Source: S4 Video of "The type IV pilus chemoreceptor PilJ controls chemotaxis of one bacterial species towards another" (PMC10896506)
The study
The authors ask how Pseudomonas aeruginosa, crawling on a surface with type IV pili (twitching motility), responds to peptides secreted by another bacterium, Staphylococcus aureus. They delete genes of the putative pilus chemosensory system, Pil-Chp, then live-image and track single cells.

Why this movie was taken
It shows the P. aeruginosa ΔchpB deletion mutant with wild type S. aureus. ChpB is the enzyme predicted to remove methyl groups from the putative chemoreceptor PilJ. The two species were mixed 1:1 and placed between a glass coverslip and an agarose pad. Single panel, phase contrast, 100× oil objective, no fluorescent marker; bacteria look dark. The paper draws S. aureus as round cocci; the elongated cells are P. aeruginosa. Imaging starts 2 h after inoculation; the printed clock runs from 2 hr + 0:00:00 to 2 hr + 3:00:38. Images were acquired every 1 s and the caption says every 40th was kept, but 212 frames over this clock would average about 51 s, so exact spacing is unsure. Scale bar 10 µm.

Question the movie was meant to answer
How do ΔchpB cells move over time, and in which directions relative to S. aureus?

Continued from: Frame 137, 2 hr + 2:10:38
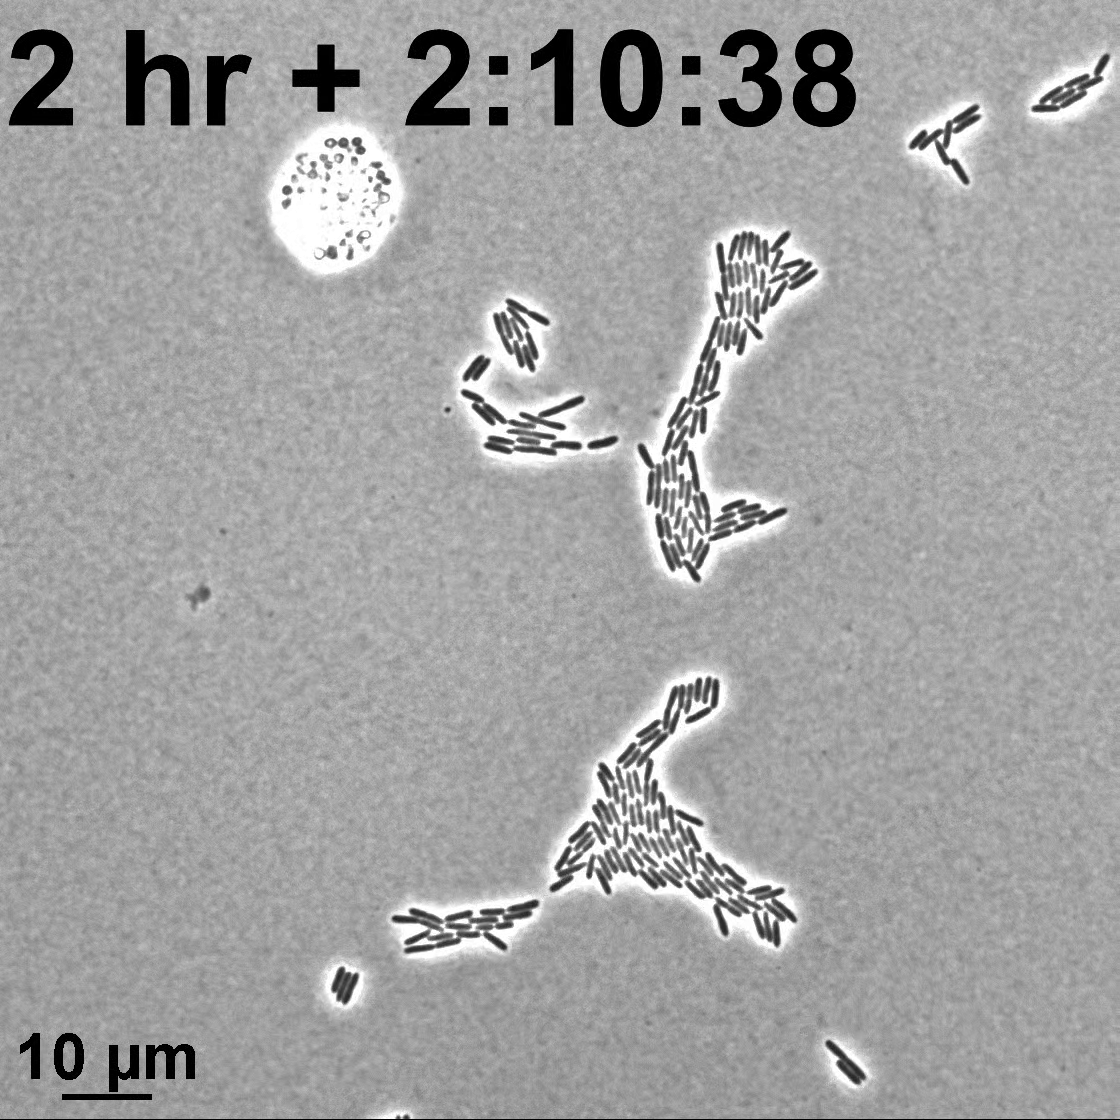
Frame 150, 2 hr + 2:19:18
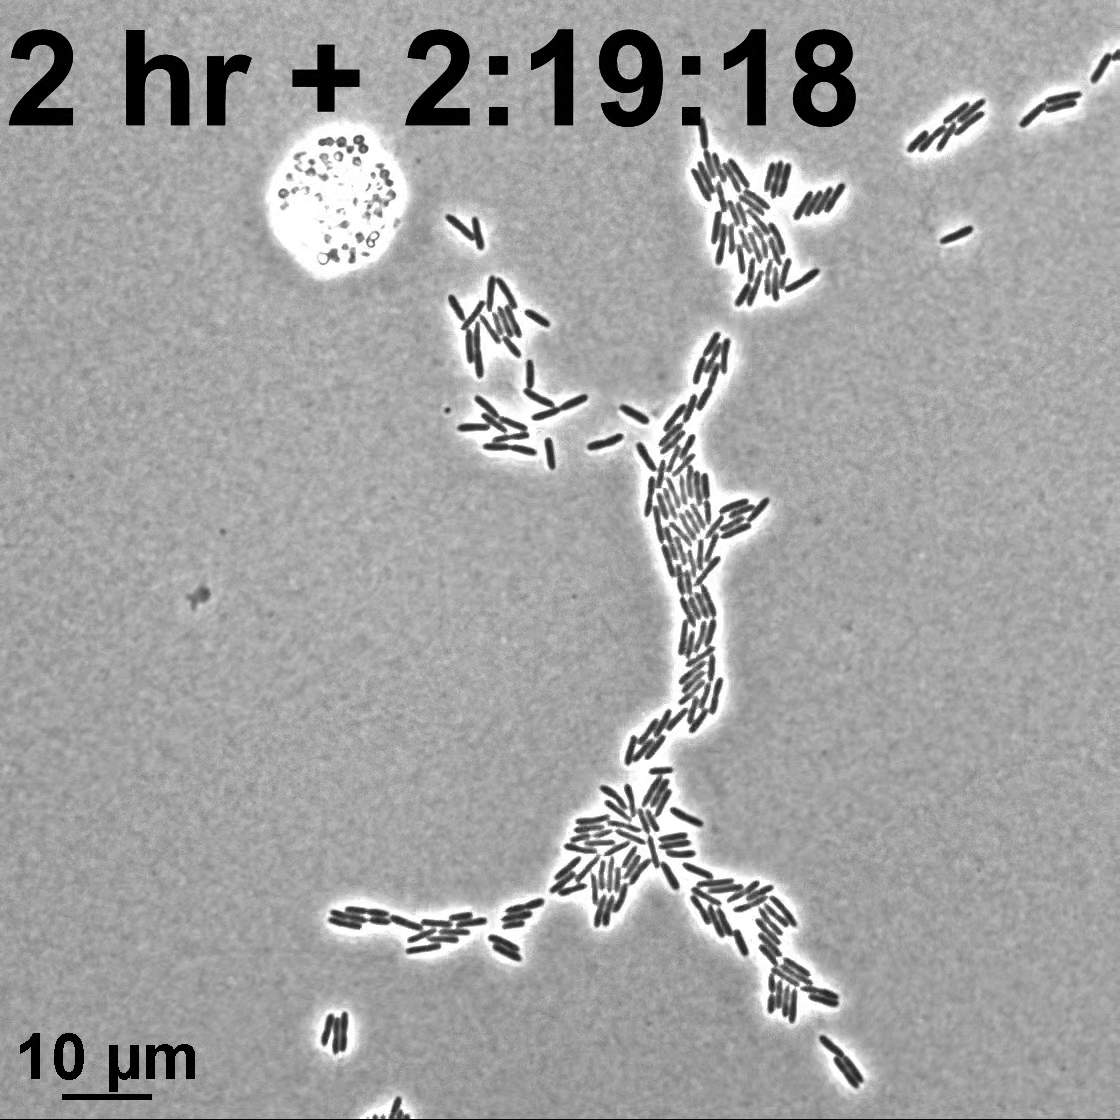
The ΔchpB rods have switched from tight rafts to looser, smaller units, and a pair has made the closest approach yet to *S. aureus*. The packet that had stalled now pushed out two rods. They detached within about two minutes, crossed bare surface and splayed into a V roughly 5 µm from the cocci, so the stall was temporary. Behind them, rods from the arm joined the packet while others scattered singly. Pilus pulling probably dominates here, since growth is too slow, and weaker side-by-side contact probably lets rods pivot and separate.

This strengthens the case for some attraction, but other groups moved elsewhere at the same time. One rod left the leading packet and stayed alone several micrometres away, turning in place; both rear arms lengthened away from the cocci. The raft's 11 µm gap closed within two minutes, then its front tore off abruptly and shed two small packets. Dispersal is accelerating, still without a shared direction.

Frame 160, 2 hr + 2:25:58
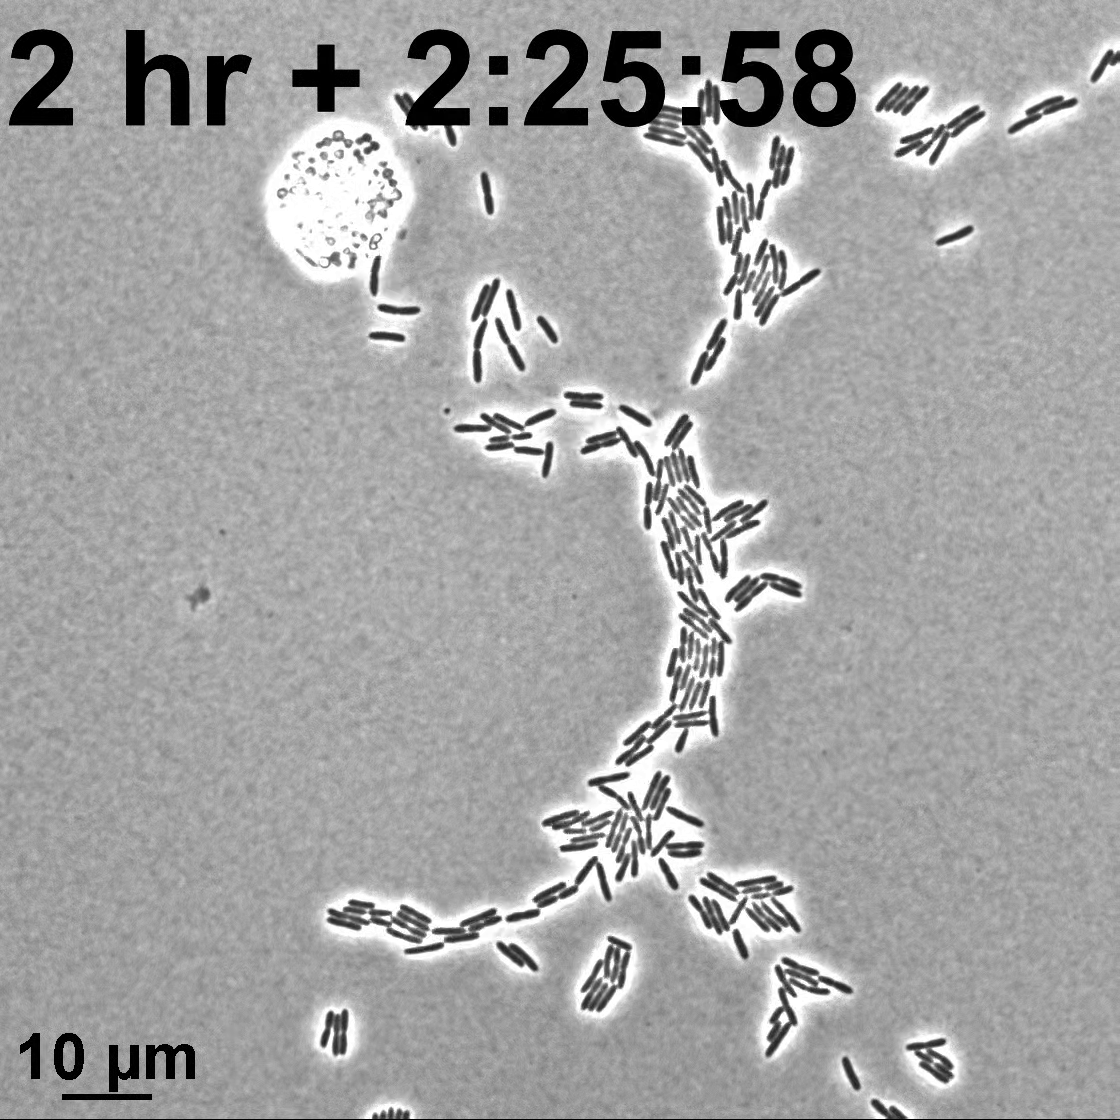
The ΔchpB rods have now made the first contact with *S. aureus*, several at once and mostly as single cells. Two more rods from the packet joined the splayed pair within about 40 s, and by 80 s three rods lay along the cluster's facing edge and tip while one of the pair stayed behind. The visitors then pivoted and slid along the rim. One has worked its way round the tip toward the far side, another still touches the facing edge, and two rods wait about 6 µm off, one of which had probably just left the rim. The packet fell from about a dozen rods to seven, and one small group passed beside the cluster rather than stopping. This local, repeated exit supports some attraction despite missing ChpB, but a nearby target, loose neighbours or previously travelled paths could also explain it.

Elsewhere pilus-driven dispersal continued in other directions: the rear fan shed about eight rods away from the cocci, the outermost rear cells moved farther off, and the raft sprouted a flank group on its far side. A thin file rejoined the raft's front within 80 s, then broke, again showing pulling rather than growth. The colony as a whole still lacks a shared heading.

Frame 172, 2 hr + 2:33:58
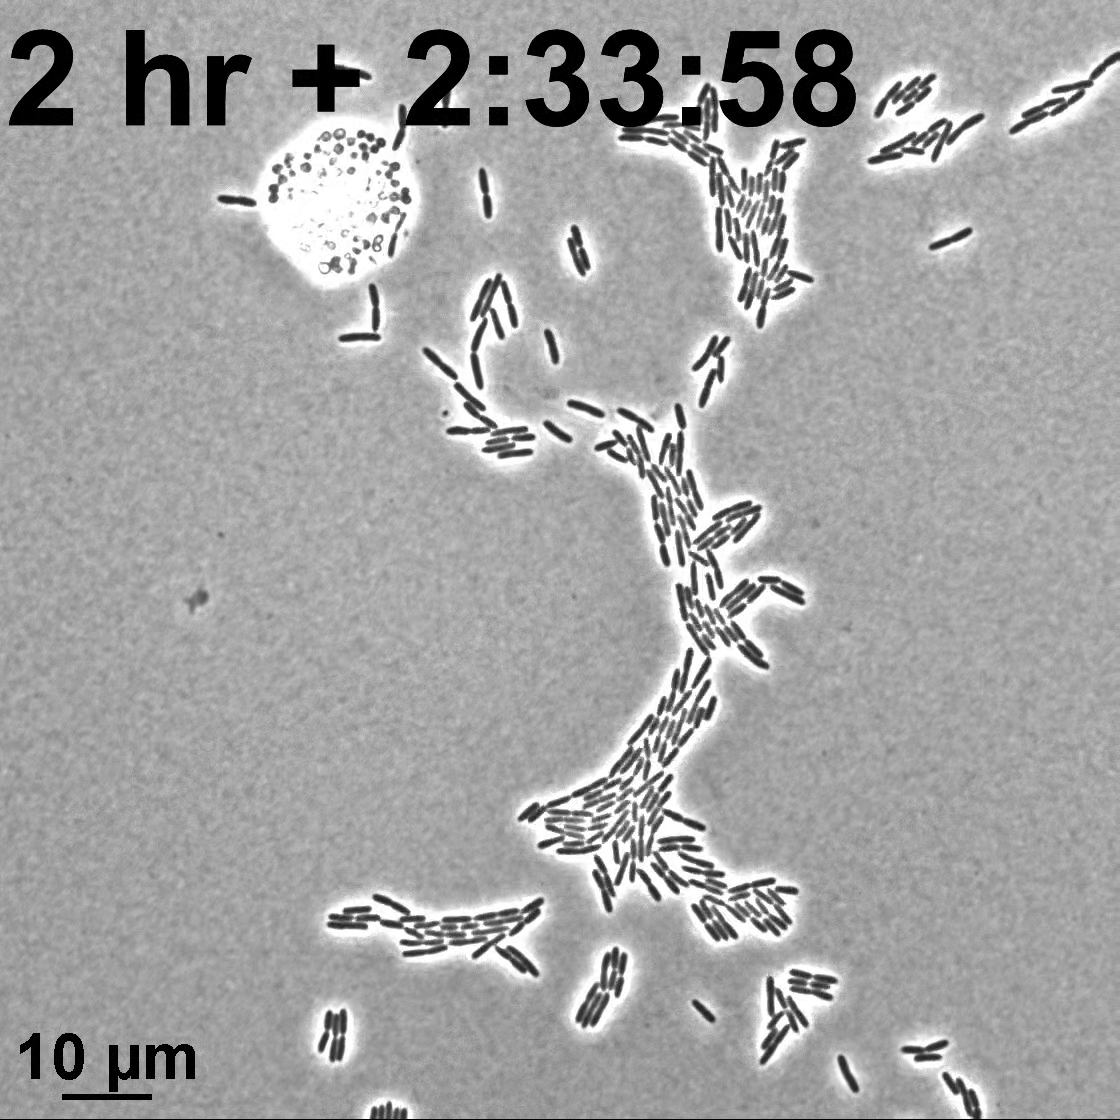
The ΔchpB rods keep exploring the rim of *S. aureus* without invading the cluster. The rod that had rounded the tip slid on along the far edge for about four and a half minutes, then swung out and stood end-on against the cocci, where it stayed. Later, one of the waiting trio left its place as a rod appeared along the facing rim, probably the same cell crossing the short gap by pilus pulling. The earlier contacting rod, however, now sits just off the edge, so touching does not always hold cells. The cluster is slightly wider but intact, which fits growth.

Behind them, the arm's group sent a short file toward the cocci, mildly strengthening the case for local attraction. Against it, a newly appeared pair travelled about 2 µm/min past the cluster, not toward it.

The main colony mostly reorganised. The raft linked to its forward group, then broke again. Its rear merged with the fan, whose jumbled rods aligned into a dense wedge while one rear arm detached. Pulling and cell–cell contact probably dominate there, with no shared heading.

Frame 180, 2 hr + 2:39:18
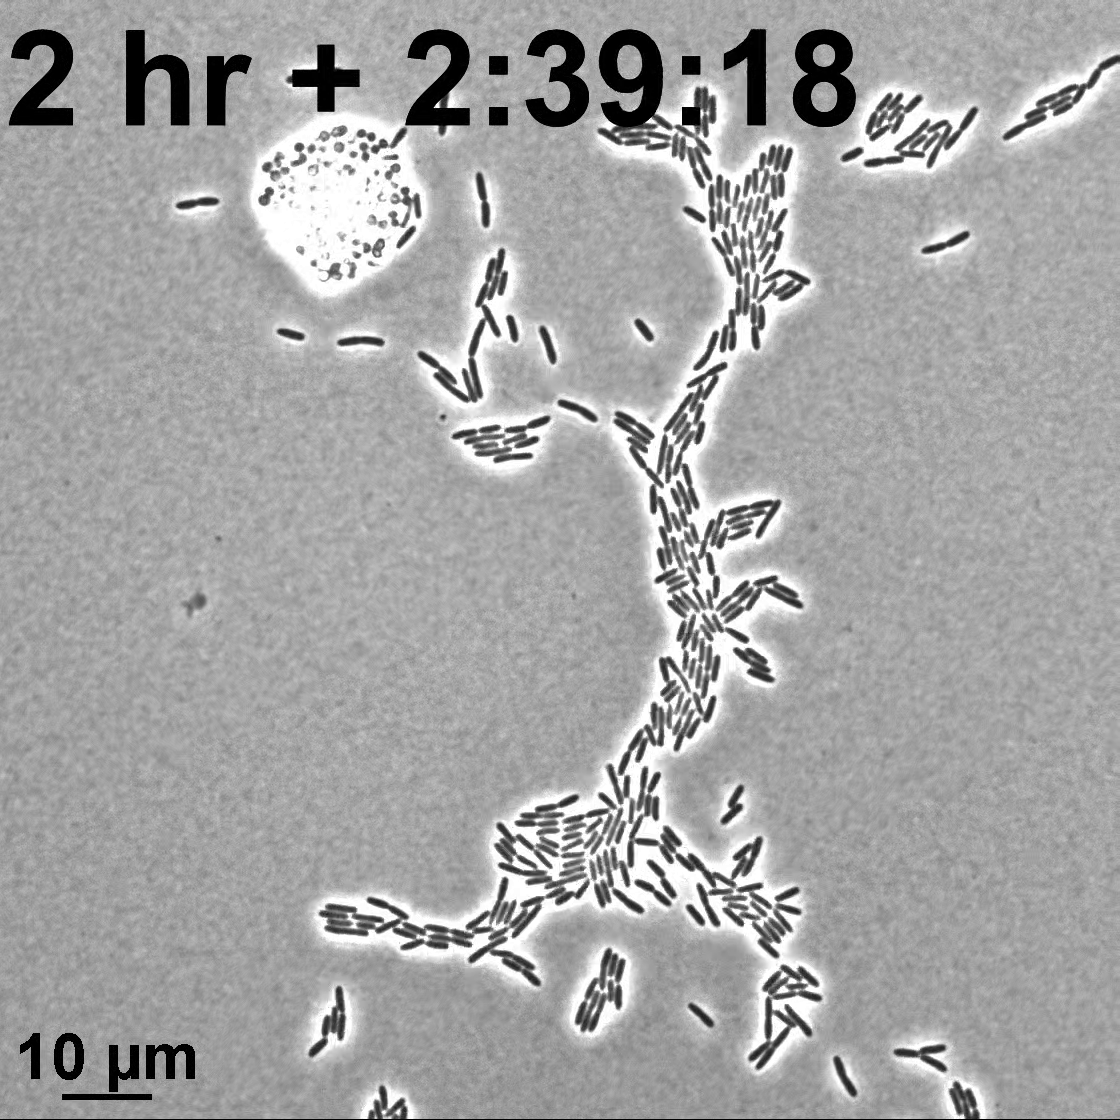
The ΔchpB rods are now losing contact with *S. aureus* almost as readily as they gain it, while the main colony pulls itself back together. The rod that stood end-on at the cluster's far side backed off about 4 µm, mostly after the first three minutes, so contact does not hold a cell there. On the facing side a rod briefly stuck out from the rim and rods now lie along it, while of the nearby V only an in-line pair remains, which has spread apart past the cluster. These cells probably pivot and pull by single pili without settling.

The pair that had been passing the cluster turned, retreated toward the raft, splayed and separated; one short rod remains, about 10 µm farther from the cocci, and its partner's fate is unseen. The arm's file broke from its packet without advancing.

Meanwhile, the raft's front rejoined the forward group and a rear arm rejoined the fan, both too quickly for growth alone, and two rods left the fan on its far side. Local visiting without retention, and no shared heading, fits impaired but not absent directional control.

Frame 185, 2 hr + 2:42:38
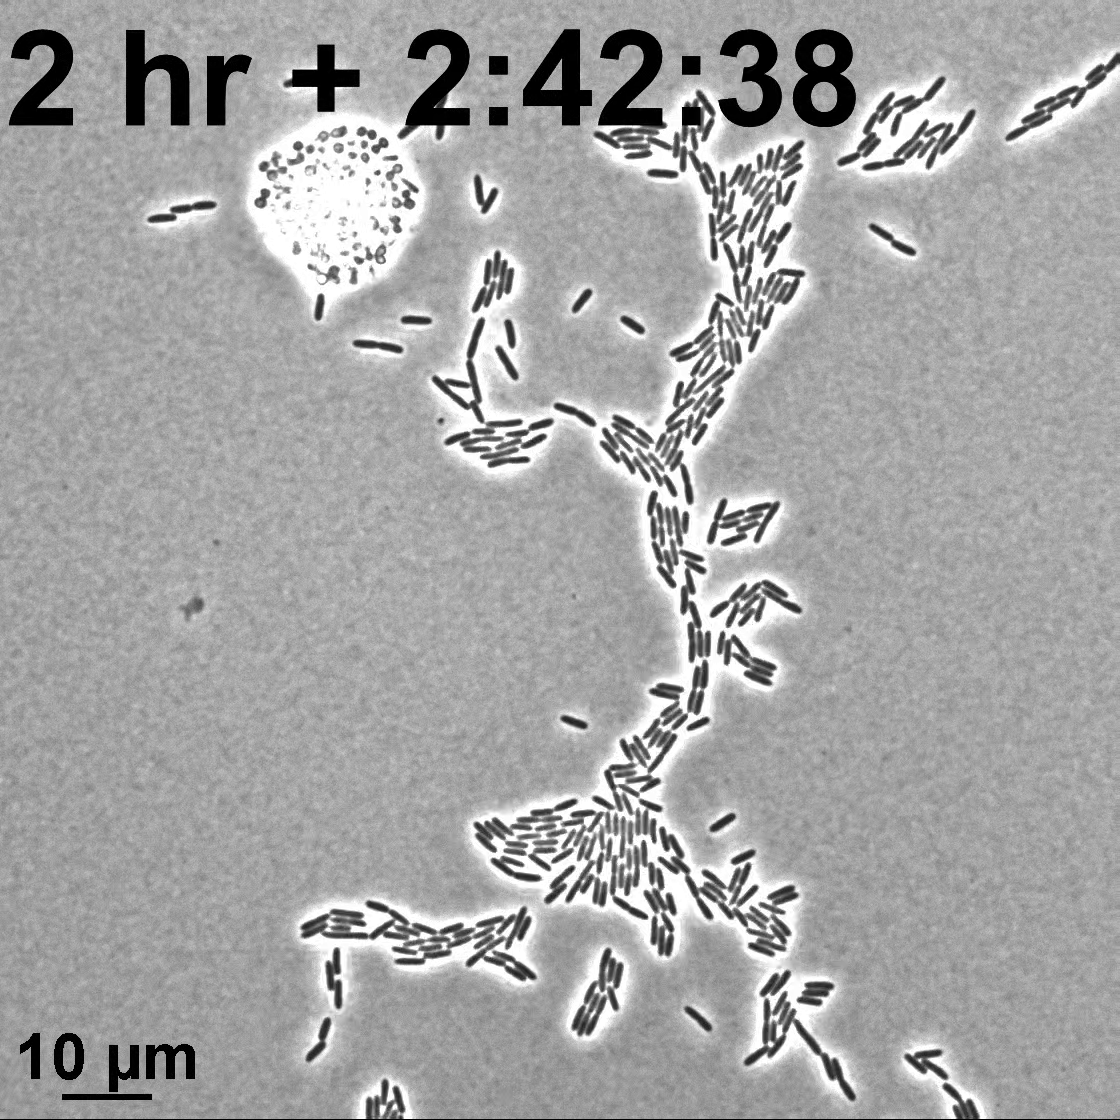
The ΔchpB rods now show their clearest solitary exploration, including movement around *S. aureus*, though still without stable attachment. A single rod left the raft's front flank and covered about 15 µm, mostly within two minutes, ending some 10 µm nearer the cocci before it slowed. At the cluster, one rod probably skirted its edge at roughly 8 µm/min and joined the rod that had backed off the far side. Rods along the lower part of the facing rim left: one probably slid around to stand end-on at the nearby tip, while another backed off several micrometres. Growth is far too slow for this, and pilus pulling is the likely motor; a flagellar contribution cannot be excluded from these frames, although in wild-type cells early single-cell exploration near *S. aureus* needs the pili (PMC6910820). These cells circulate near *S. aureus* more than they home in and stay.

Meanwhile, raft cells redistributed rather than advanced. The front thickened as the middle thinned to one or two rods, stranding three flank groups. The rear fan packed into aligned files, and late on an arm tore away. Local visits continue, but the colony lacks a shared heading.

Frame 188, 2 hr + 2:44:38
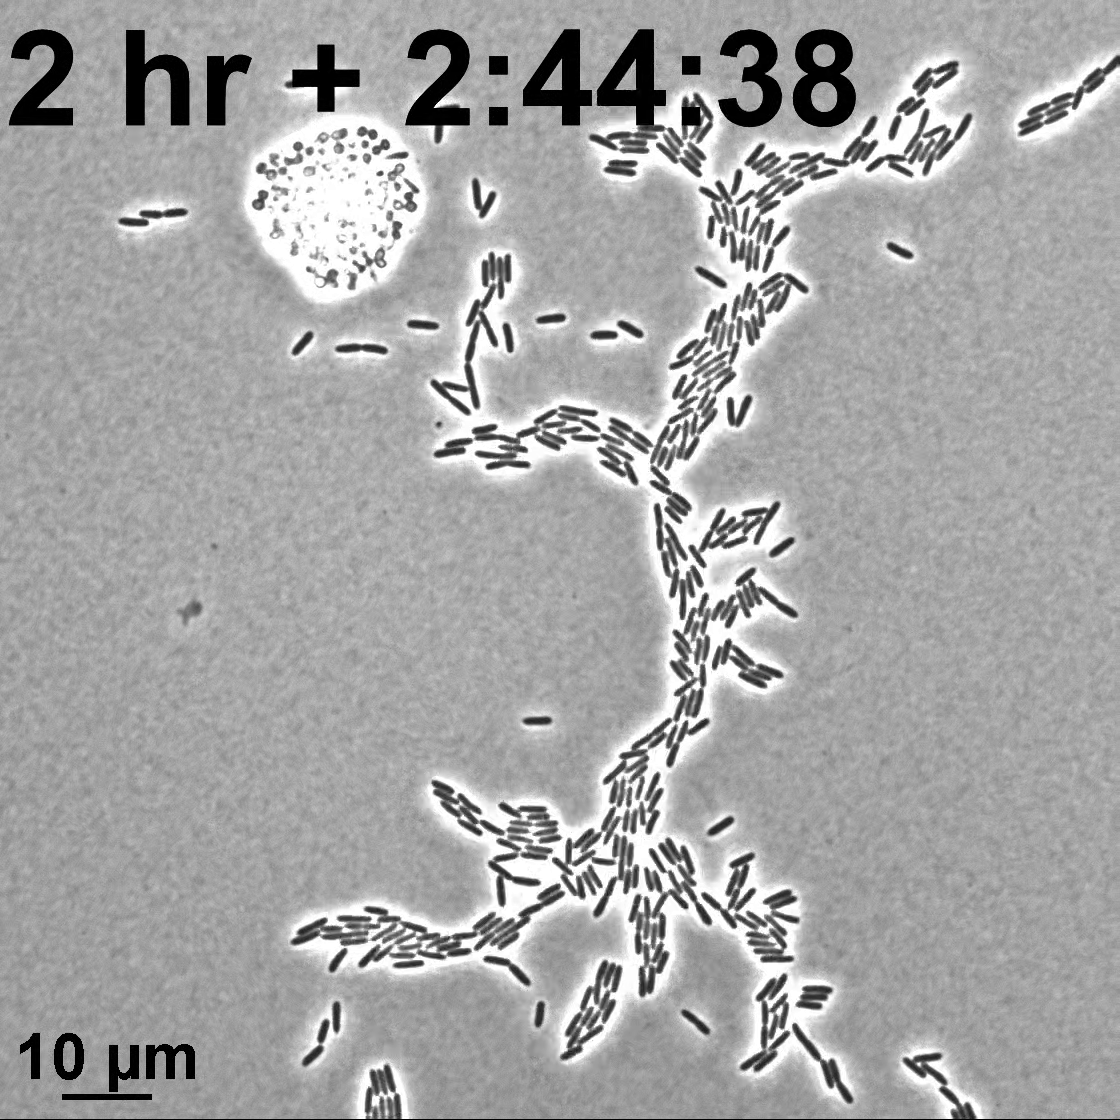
The ΔchpB rods are exploring singly more often while the colony rapidly rewires, and *S. aureus* holds its visitors unevenly. The rod standing end-on at the cluster's tip was off it within 40 s, and a rod, probably the same one, now lies several micrometres away. Two rods, however, lie along the facing rim in successive frames, so not every contact breaks at once. The in-line group on the far side retreated about 3 µm.

New scouts leave the raft's facing flank. One slid past the earlier stationary scout at roughly 7 µm/min, another stands alone beside the flank, and a third rod moved about 4 µm nearer the cocci. Against a shared bias, a splayed pair left the opposite flank.

The facing arm reached its packet within 40 s, and the raft's front swung over to the forward group. The torn rear arm rejoined the fan, which then broke from aligned files into spoke-like lobes as cells refilled the raft's neck. Pili pulling on neighbours probably drive these reversible links; growth is too slow. Approach persists locally, without a common heading.

